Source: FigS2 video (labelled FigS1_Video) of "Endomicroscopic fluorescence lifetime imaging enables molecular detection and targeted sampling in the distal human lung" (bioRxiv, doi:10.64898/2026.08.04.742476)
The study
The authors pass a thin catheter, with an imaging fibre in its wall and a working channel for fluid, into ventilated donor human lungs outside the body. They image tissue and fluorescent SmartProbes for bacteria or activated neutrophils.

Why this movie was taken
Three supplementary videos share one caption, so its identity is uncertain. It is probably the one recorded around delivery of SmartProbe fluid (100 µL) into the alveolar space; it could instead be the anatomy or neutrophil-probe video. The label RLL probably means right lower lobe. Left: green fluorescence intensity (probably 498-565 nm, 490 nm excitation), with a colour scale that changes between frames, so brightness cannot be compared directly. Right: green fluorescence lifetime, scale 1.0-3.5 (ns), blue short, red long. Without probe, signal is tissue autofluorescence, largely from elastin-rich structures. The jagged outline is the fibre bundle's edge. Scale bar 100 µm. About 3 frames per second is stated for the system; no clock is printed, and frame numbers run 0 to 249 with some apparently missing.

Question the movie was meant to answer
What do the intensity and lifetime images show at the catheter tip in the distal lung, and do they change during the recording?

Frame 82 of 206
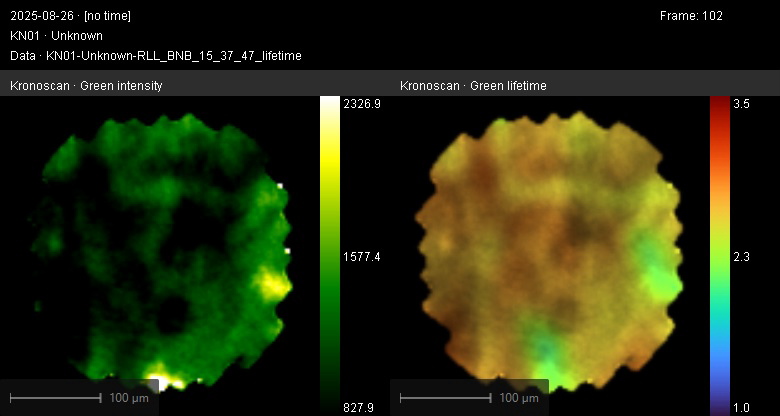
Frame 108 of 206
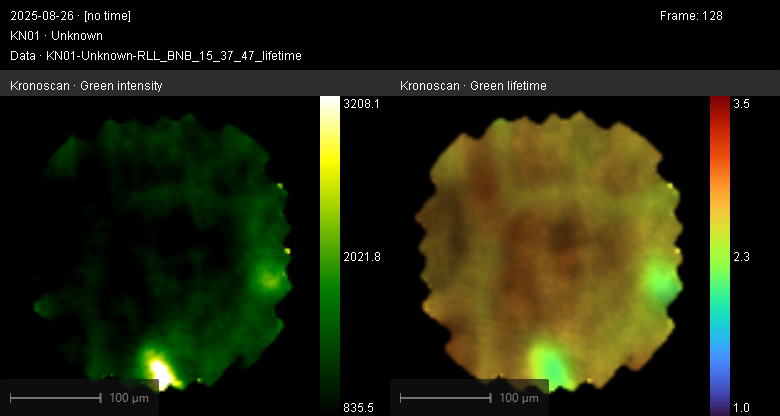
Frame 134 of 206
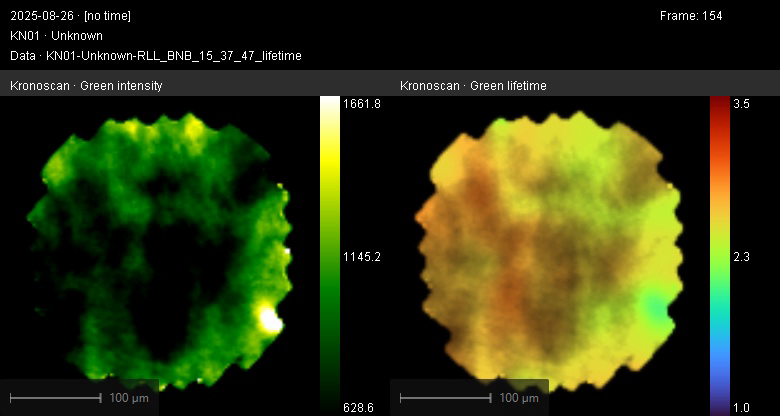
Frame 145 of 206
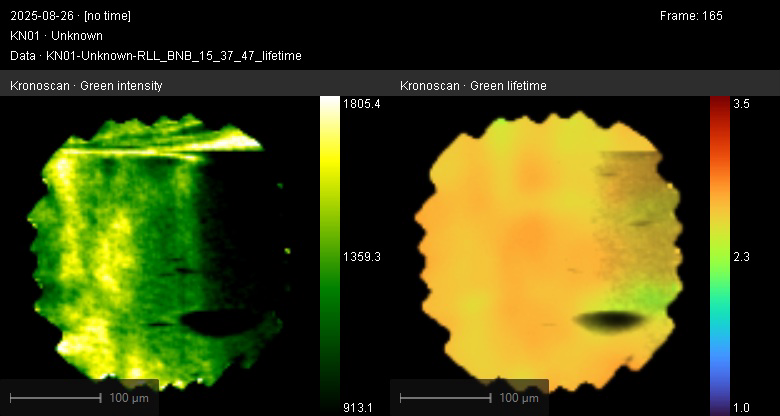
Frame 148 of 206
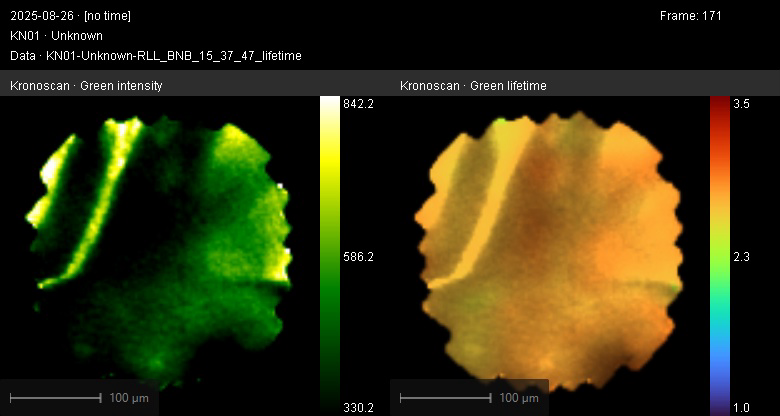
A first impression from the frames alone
Tissue-bound compact bodies with the shortest lifetimes before the final scaffold. Frames: two bright bodies ride with the tissue for several breaths. The lower one is about 30 by 45 µm, peaks near 3,200 and reads 2.0-2.3 ns even though the map averages it with longer-lived tissue over about a breath, so its own lifetime may be shorter still. Knowledge: lung macrophages can autofluoresce and elastin is bright. The published neutrophil probe is fluorescein-based and did not label alveolar macrophages (PMC7806726), so this size and lifetime fit it poorly. Inference: a macrophage cluster, pigment-laden cells, an elastin knot at an alveolar mouth, or labelled cells. The final scaffold reads a similar 2.1-2.2 ns, which keeps dense elastin in play.

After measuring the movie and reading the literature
Bright short-lifetime lung spots: the authors' neutrophil-probe signal
Two bright, short-lifetime spots that move with breathing in this one lung movie are most likely what the authors made it to show: neutrophils, put into the lung on purpose, lit up by a neutrophil-sensing dye, although no cell stain proves it.

What cannot be tested comes first: no cell marker, spectrum or unaveraged decay exists for these bodies, and no second probe movie is supplied. Their identity is inferred.

The observation is sound. After the printed scales were read and colours converted to values, two compact bodies stand out in one movie. The lower is about 30 by 48 µm and peaks near 3,200 over a median of about 1,000; the side one is about 35 by 43 µm and near 2,000. They fall to 2.03-2.1 ns in tissue near 2.6 ns. A compact spot with a local lifetime drop above 0.2 ns occurs in 63 of 84 frames at 58-141, against 3 of 57 before and 1 of 65 after. The bodies move together (r = 0.91, 31 frames) with a 16-frame period that matches ventilation. The lifetime map follows brightness pooled over about ten frames, so their own lifetime is probably shorter, but its value is not recoverable.

The first reader listed labelled cells last and thought the lifetime fitted the probe poorly. The movie's identity changes this. It is Fig S5, captioned as activated neutrophils then the neutrophil probe, with signal from about 0:20. At three frames per second that is frame 60; the bodies enter at 58-61. The clock holds on S1. Fig 3c puts labelled neutrophils at about 1.6-1.9 ns in tissue near 2.7 ns.

S1, from the same day and lobe label, has such a spot in 0 of 247 frames and S2 in 0 of 34 usable frames. That S1 is the same lung before probe is inferred from file names.

Several measurements count against certainty. S1 tissue reads 2.11 ns, so 2.1 ns is not specific to the probe and S1 could not reveal an elastin knot by lifetime. Strands before the bodies arrive are also shorter than their surroundings (2.41-2.44 ns). The authors' rule, rebuilt on display images, is positive in 82 of 84 body frames but also in 26 of 57 earlier and 195 of 247 S1 frames; a stricter version still passes 7 of 57 earlier frames. The bodies are wider than one neutrophil.

Absolute brightness (3,208 against 1,398 in S1) and the captioned timing decide it. Labelled neutrophils, probably clumped, about 80%; elastin 10%; autofluorescent macrophages 7%; pile-up 3%. Alveolar macrophages gave no signal with this probe in PMC7806726, the nearest separate paper.

This is the paper's intended positive signal, already captioned there. Only size, co-motion and averaging are added.

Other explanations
1. Elastin knot or other dense tissue, about 10%. For: S1 tissue at 2.11 ns; pre-body strands also shorter than background; 22 of 247 S1 frames have a compact spot above 2x median. Against: none of 247 S1 frames has one above 2.5x, against 21 of 84 body frames; absolute brightness; caption timing.
2. Autofluorescent macrophages or pigment-laden cells, about 7%. For: size (established knowledge). Against: caption and timing; none in S1. Human alveolar macrophages gave no NAP signal (PMC7806726), which argues against labelled but not autofluorescent ones.
3. Pile-up or display artefact, about 3%. Against: tissue at 2,000-2,400 counts before frame 55 reads 2.55 ns and frames 60-141 read 2.3 at the same counts; the final scaffold is short at 200-700 counts; an earlier detector design was built to avoid pile-up. That paper describes a related instrument, not this one.

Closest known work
Nearest: the source preprint itself (opened). Same movie, same signal. Left as new: only measurements of size, co-motion and averaging.
PMC7806726 (opened in passages): same probe with three quenched fluoresceins; labels activated neutrophils, not activated alveolar macrophages. My searches of it returned no lifetime result.
PMC6363193 (opened in passages): earlier lung lifetime endomicroscope; calcein-labelled monocytes brighter than autofluorescence, and NBD-PMX bacteria. The passages read show no neutrophils.

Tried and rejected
- Correction: my first draft said 71 of 206 frames (65 in 60-141) met the spot test. The recount is 67 of 206, with 63 in 60-141.
- Against my reading: the authors' NAP rule, rebuilt on display images, is positive in 82 of 84 frames at 58-141, but also in 26 of 57 earlier frames and 195 of 247 S1 frames. Requiring intensity above 1.5x median and a lifetime drop over 0.2 ns leaves 79 of 84, but still 7 of 57 earlier and 3 of 65 later frames; S1 falls to 0 of 247. The pre-58 cases viewed are strands at the upper left or field edge, not compact bodies. This is not a test of the authors' pipeline.
- Relative brightness alone does not separate: above 1.5x median, 166 of 247 S1 frames pass.
- S2 reaches a scale limit of 1,923 without such spots, but date and instrument settings differ.
- Pile-up and display scaling: rejected as main cause.
- Final scaffold as evidence for elastin: weakened but not removed. It matches S1 tissue (2.12 against 2.11 ns), so it looks like ordinary tissue.
- True unaveraged lifetime: not recoverable.

